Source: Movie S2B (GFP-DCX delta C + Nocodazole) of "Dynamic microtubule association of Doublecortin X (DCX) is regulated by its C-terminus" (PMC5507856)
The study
The authors use fluorescence recovery after photobleaching (FRAP) in living cultured cells to study how doublecortin (DCX), a microtubule-associated protein, exchanges on microtubules, and whether its C-terminal region, drugs acting on microtubules, or hyperosmotic stress matter.

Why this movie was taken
It is one of a set comparing full-length and truncated DCX, untreated or with nocodazole or taxol. COS-1 cells transiently express GFP-DCX ΔC (residues 1–275, lacking the C-terminus); green is this protein. Cells had nocodazole (20 µM, 2 h), used to depolymerise microtubules. Single-channel confocal view, 63x objective, 37 °C. Protocol: ten prebleach images, a small region bleached for 1 s at full laser power, then images every 3 s for 60 s. The movie has 60 frames, so the exact time per frame is unsure. No clock, scale bar or bleach box is visible in the first and last frames.

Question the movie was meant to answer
After a small region is bleached in a nocodazole-treated cell, does GFP-DCX ΔC fluorescence return there, and if so how fast and how fully?

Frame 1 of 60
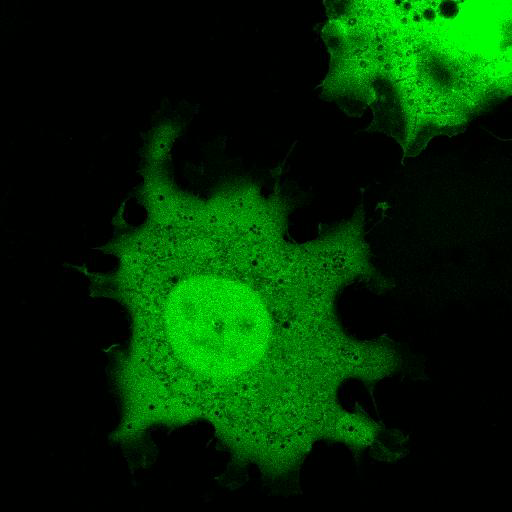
COS-1 cells normally carry a radiating array of microtubules, and doublecortin binds the lattice in the grooves between protofilaments, stabilising it. The truncated protein here (residues 1–275) keeps both tubulin-binding DC domains but lacks the serine/proline-rich C-terminal tail. On intact microtubules, recovery after bleaching would reflect unbinding and rebinding as well as diffusion. Nocodazole binds tubulin dimers and blocks their assembly, so dynamic microtubules shrink away, and bleaching here asks how mobile DCX ΔC is once most of its binding sites are gone.

In the central cell that loss appears largely complete: GFP-DCX ΔC fills the cytoplasm as a grainy haze with no clear filament network, although faint surviving polymer or tubulin-bound DCX could hide in it. The protein also fills the nucleus, more brightly than the cytoplasm, and is reduced in what are probably nucleoli. At roughly 58 kDa, the fusion could probably enter slowly through nuclear pores; the enrichment may reflect nuclear retention or fewer excluding organelles. Small round vesicles or droplets exclude it from the cytoplasm. The scalloped margin with thin processes fits partial retraction, which microtubule loss can promote by activating RhoA contractility, but there is no pre-drug view. The neighbour expresses far more protein. No bleached region is evident yet.

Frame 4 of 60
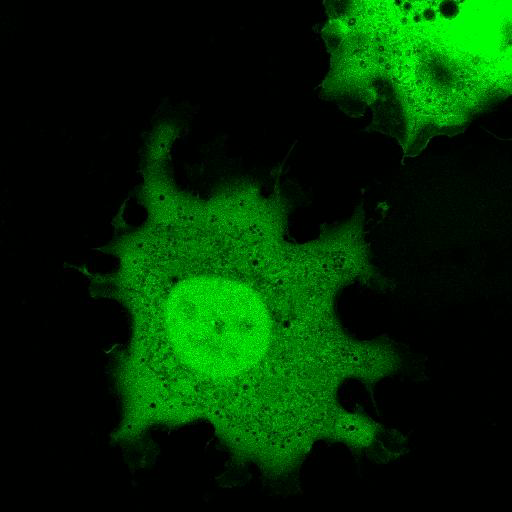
The bleach pulse destroys part of the GFP-DCX ΔC fluorescence between frames 3 and 4, in the cytoplasm between the nucleus and the margin with the long curved arm. Signal there steps down by about 20% in one frame, while the far cytoplasm and the neighbour change by less than 1%. A focus change or laser flicker would not darken just one part of one cell, and the companion movies of this study that I compared (untreated, nocodazole and taxol cells) show a local loss at the same frame.

The deficit is already blurred. It is deepest at its centre and fades outward over roughly half a nuclear diameter, with no sharp border. In the untreated cell with this truncated protein, the same frame shows a compact spot that has lost almost half its signal. Without microtubules to hold it, unbleached protein probably diffused in, and bleached protein out, before this image was complete, so the depth seen here understates what the laser removed.

The deficit stops at the nuclear edge and the nucleus loses nothing measurable. The envelope therefore keeps the two pools apart on this time scale. The excluded vesicles barely move, and no filaments have emerged.

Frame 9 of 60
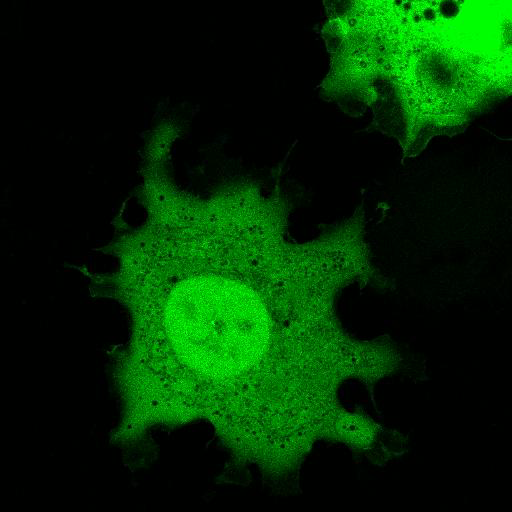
GFP-DCX ΔC refills the bleached cytoplasm, and most of the refilling is over almost at once. The site held about 80% of its original fluorescence in frame 4, reaches about 90% in frame 5 and 93% in frame 6, and then creeps to about 95% by frame 9. About half the visible loss is repaired in one frame and two thirds in two.

This is mixing within the cytoplasm. As the centre brightens, the shallow deficit spreads until the whole cytoplasm on that side of the nucleus is evenly 4 to 7% dimmer than before. A mostly unbound protein would do this: bleached and unbleached molecules exchange by diffusion, with little delay from binding. The slower second step probably reflects the longer path for unbleached protein coming around the nucleus from the opposite side, although weak binding to tubulin or surviving polymer could also slow it.

The nucleus stays at its earlier level, so it neither shares the loss nor visibly supplies the refill. Short, dark, elongated gaps around the nucleus are probably mitochondria or other membranes, and could make the diffusion path more winding. No filament can be followed.

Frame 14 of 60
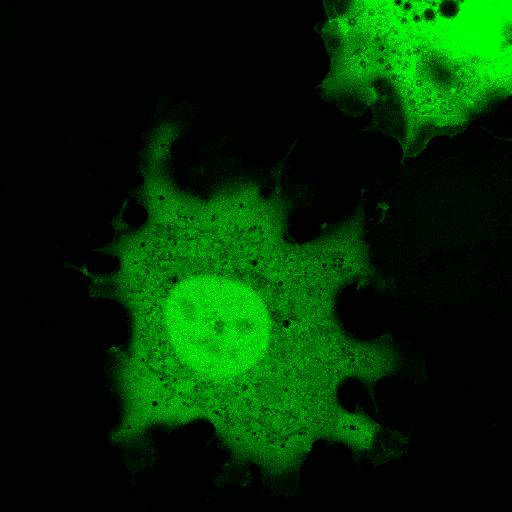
GFP-DCX ΔC continues its slow phase of recovery. The bleached site moves only from about 95% of its starting fluorescence to about 96 to 97%, and the cytoplasm on that side of the nucleus is still about 3% dimmer than it was. No distinct dark spot remains, so what is left is a regional shortage of fluorescent protein. The cytoplasm on the far side of the nucleus keeps its level, and the remaining difference is too shallow to judge by eye.

A large pool locked onto surviving microtubules should have left a compact dark mark at the site. Its absence supports a mostly mobile protein in this nocodazole-treated cell. The slow tail probably comes from protein crossing the narrower routes past the nucleus, crowded with organelles.

The nucleus keeps its higher concentration, and excluded vesicles make only small local shifts. At the fringe farthest from the neighbour, a small bright fold appears on the thin flap by frame 14, probably an actin-driven ruffle. No filaments appear, so microtubule regrowth remains unsupported.

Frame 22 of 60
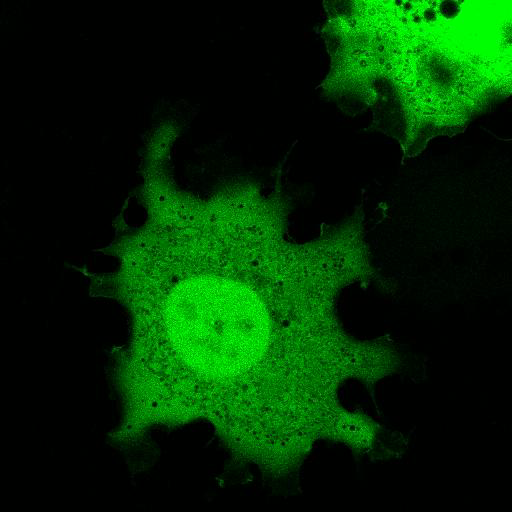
GFP-DCX ΔC nearly completes its return. The bleached site rises from about 97% to 99% of its starting fluorescence, and the cytoplasm on that side of the nucleus from about 97% to 98.5%. The two sides of the cytoplasm are levelling out, as expected if one connected, mobile pool is mixing around the nucleus. Some thin lobes at the margin dim slightly, but the cytoplasm as a whole does not; those lobes are probably thinning or leaving the focal plane.

The cell edge is now the part that visibly moves: small, bright folds become more distinct along the concave margin on the side facing the neighbour, and at both ends of the thin fringe at the opposite side. These are probably actin-driven ruffles, which do not require microtubules, although actin is unlabelled. The main outline holds, so there is no visible collapse or spreading. The excluded vesicles still only jiggle, and no filaments reappear.

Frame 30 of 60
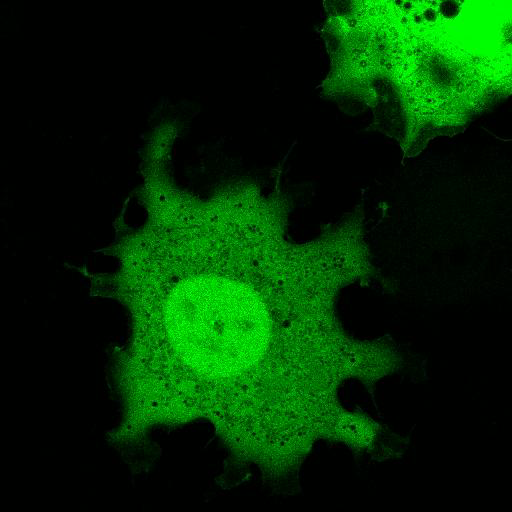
GFP-DCX ΔC regains its starting level at the bleached site, which averages about 100% by frames 28 to 30. The cytoplasm on that side of the nucleus is within about 1% of the opposite side. Virtually all the visible loss has therefore been replaced, leaving little room for a fraction bound tightly enough to stay put. Rapid exchange on a few surviving sites would go unnoticed, and protein that recovered before the first postbleach image is not counted.

The cell edge keeps remodelling. The bright fold on the concave margin facing the neighbour has shrunk back, while the separate ruffles at the opposite fringe have given way to a broader thin flap. Such reversible changes suggest ongoing local actin-driven protrusion and withdrawal without net spreading. Excluded vesicles largely hold their places, and no recognisable filaments reappear, so there is still no sign of microtubule regrowth.

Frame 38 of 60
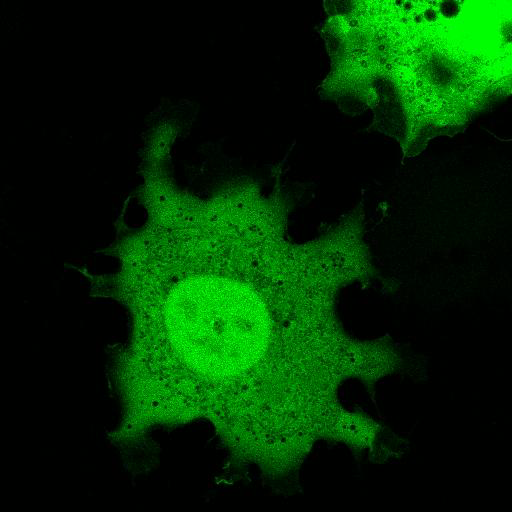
GFP-DCX ΔC has reached a plateau: the bleached site stays within a percent or so of its starting level, and the cytoplasm on the two sides of the nucleus remains matched. The pool has finished mixing as far as this view can tell. The nucleus is still brighter and the probable nucleoli still dim, so cytoplasmic mixing has not evened out the difference across the nuclear envelope.

The visible activity is again at the cell edge. At the fringe farthest from the neighbour, the thin flap seen earlier gives way to a compact, wavy bright fold by the latest frames. Its lamella has probably lifted and buckled back as a ruffle, driven by actin and myosin. The fold probably looks brighter because more cytoplasm lies in the optical section there, rather than because DCX has bound something new; actin is unlabelled, so this is inference. The cell body neither spreads nor retracts, excluded vesicles make only small shifts, and no microtubule-like filaments reappear.

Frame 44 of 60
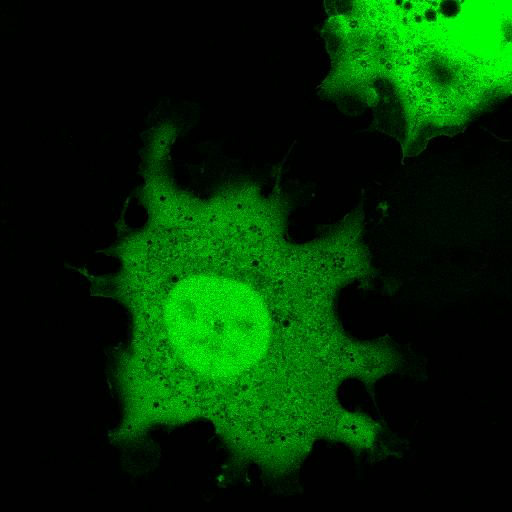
GFP-DCX ΔC holds its recovered level at the bleached site, and no dark patch remains. The recovery is therefore lasting, as expected once bleached molecules are diluted through the cytoplasm.

The cell margin continues its cycle of protrusion and withdrawal. The wavy fold at the fringe farthest from the neighbour shrinks over several frames to a compact bright spot, probably as the ruffle gathers into a tight fold on the cell. At a nearby lobe, a thin rounded flap becomes ragged and creased, and covers clearly less area than it did at the start, so it is folding or retracting. The flap on the lobe at the other side of the fringe has meanwhile extended a little. The main cell body does not follow these edges in or out, so the activity stays local and fits actin turnover that continues without an evident microtubule array. Excluded vesicles still make only small shifts, and no filaments reappear.

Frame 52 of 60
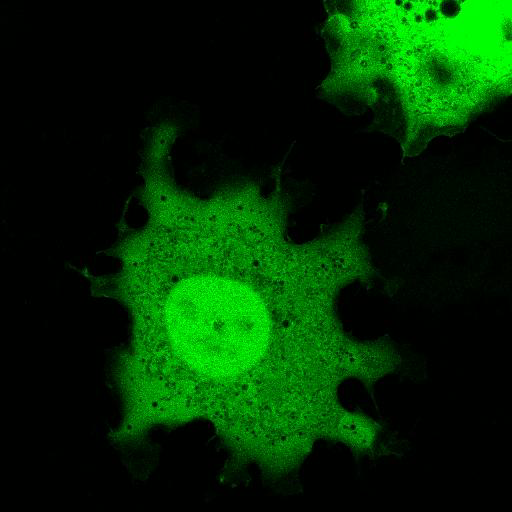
GFP-DCX ΔC remains evenly mixed through the cytoplasm: the bleached site and its surroundings keep their recovered level. No slow component is left to follow. A tightly bound pool would instead appear as a small deficit that persists, as it does at the bleach site of the untreated cell with the same protein.

Along the fringe farthest from the neighbour, the compact remnant of the ruffle first spreads again into a bright bar along the edge, around frames 46 to 49, and then contracts to a small point by frame 52. The fold therefore re-forms briefly before it collapses, probably through renewed actin assembly at the edge followed by disassembly. The thin flap at the nearby lobe continues to shrink and loses part of its outer sheet, which fits retraction. A small bright tag also appears on the concave margin facing the neighbour, probably another local fold. Excluded vesicles shift only slightly, and no filaments return.

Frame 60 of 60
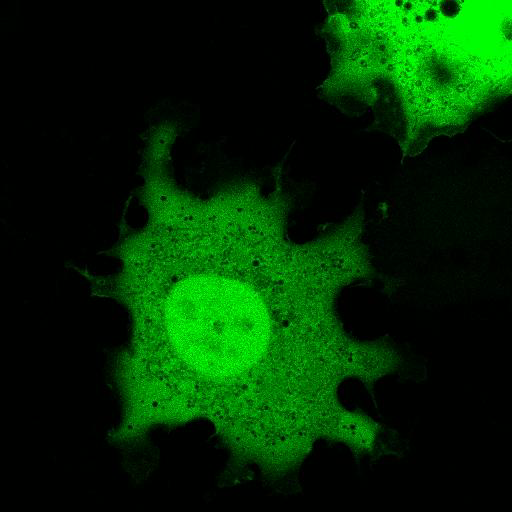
GFP-DCX ΔC ends the movie diffuse and nucleus-enriched, with the bleached cytoplasm back at its starting level. The recovery was fast in its first step and complete within about 1 to 2% of the unbleached cytoplasm. That is what a mostly unbound pool would do after losing its microtubule sites. The nucleus still holds the higher concentration; it ends a few percent brighter than at the start, but the neighbour's centre brightens too, so this could be a slow focus change instead of import.

At the fringe farthest from the neighbour, the last point of the old ruffle fades by about frame 54, and several small bright folds appear on a thin flap, probably new actin-driven protrusion. The flap beside the adjacent lobe is more clearly outlined but does not regain its lost area, so its retraction has lasted to the end. The bright tag facing the neighbour flattens. Excluded vesicles still only jiggle, the dark elongated gaps are probably mitochondria, and no microtubule-like filaments have returned.

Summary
Doublecortin normally sits on microtubules, but nocodazole binds tubulin dimers and stops dynamic microtubules from being replaced. GFP-DCX ΔC keeps its tubulin-binding domains, yet with few sites left it spreads through this COS-1 cell as a grainy haze with no traceable filament network. The bleach falls between frames 3 and 4, in the cytoplasm between the nucleus and the margin with the long curved arm. By frame 4 the loss is about 20% at its centre and already blurred. The protein refills most of it within two frames, then levels out slowly across the cytoplasm until about frame 30. The nucleus, brighter throughout, does not share the loss.

The cell edge also changed. At the fringe farthest from the neighbour, ruffles appeared by frame 22, gave way to a flap around frame 30, folded by frame 38, gathered to a bright spot by frame 44, spread briefly around frame 48, shrank to a point by frame 52, and were replaced by new small folds by frame 60. A flap at a nearby lobe lost about a third of its area. Actin turnover probably drove this. The cell body neither spread nor retracted, and vesicles that exclude the protein made only small shifts.

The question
Yes. GFP-DCX ΔC fluorescence returns, quickly at first and almost fully. The bleached site holds about 80% of its starting level in frame 4, 90% in frame 5, 93% in frame 6, 95% by frame 9, 97% by frame 16, 99% by frame 22 and 100% by frame 30, where it stays. Half the visible loss is repaired in one frame. If each frame were one 3 s image, that would be about 3 s for half and 75 to 80 s for all, but three prebleach frames do not match the stated ten, so the clock is unsure.

The companion movie of ΔC without drug shows a compact spot at about 55% of its start in frame 4, 71% in frame 6 and only about 83% around frame 50. The contrast fits nocodazole freeing a pool that microtubules otherwise hold. It is one cell each, the measured core was slightly smaller there, and laser doses may differ.

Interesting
1. The refilling has two steps: a fast one at the site, then a slow one over the whole cytoplasm on that side of the nucleus. The slow step could be diffusion around the nucleus and organelles, or weak binding to tubulin or leftover polymer. I am confident of the two steps, not of the cause. Repeat with GFP alone in drug-treated cells and model the cell's real shape.

2. The bleach stops at the nuclear edge, and the nucleus stays brighter than the cytoplasm. Exchange across the envelope is therefore slow compared with cytoplasmic mixing. Besides retention or organelles diluting the cytoplasm, active import is possible: in glioma work, DCX enters nuclei using a signal between residues 47 and 70 (PMC7017634), which ΔC keeps. In the companion nocodazole cell with full-length DCX, the nucleus is about level with the cytoplasm. Mutate the signal, compare more cells, and bleach the whole nucleus.

3. The cell keeps ruffling locally without an evident microtubule array and without net spreading. Nocodazole can release GEF-H1, which activates RhoA (PMC7399486), so contractility may limit advance. The ruffling is clear, but this cause is a guess. Image actin before and after the drug, with and without a ROCK inhibitor.

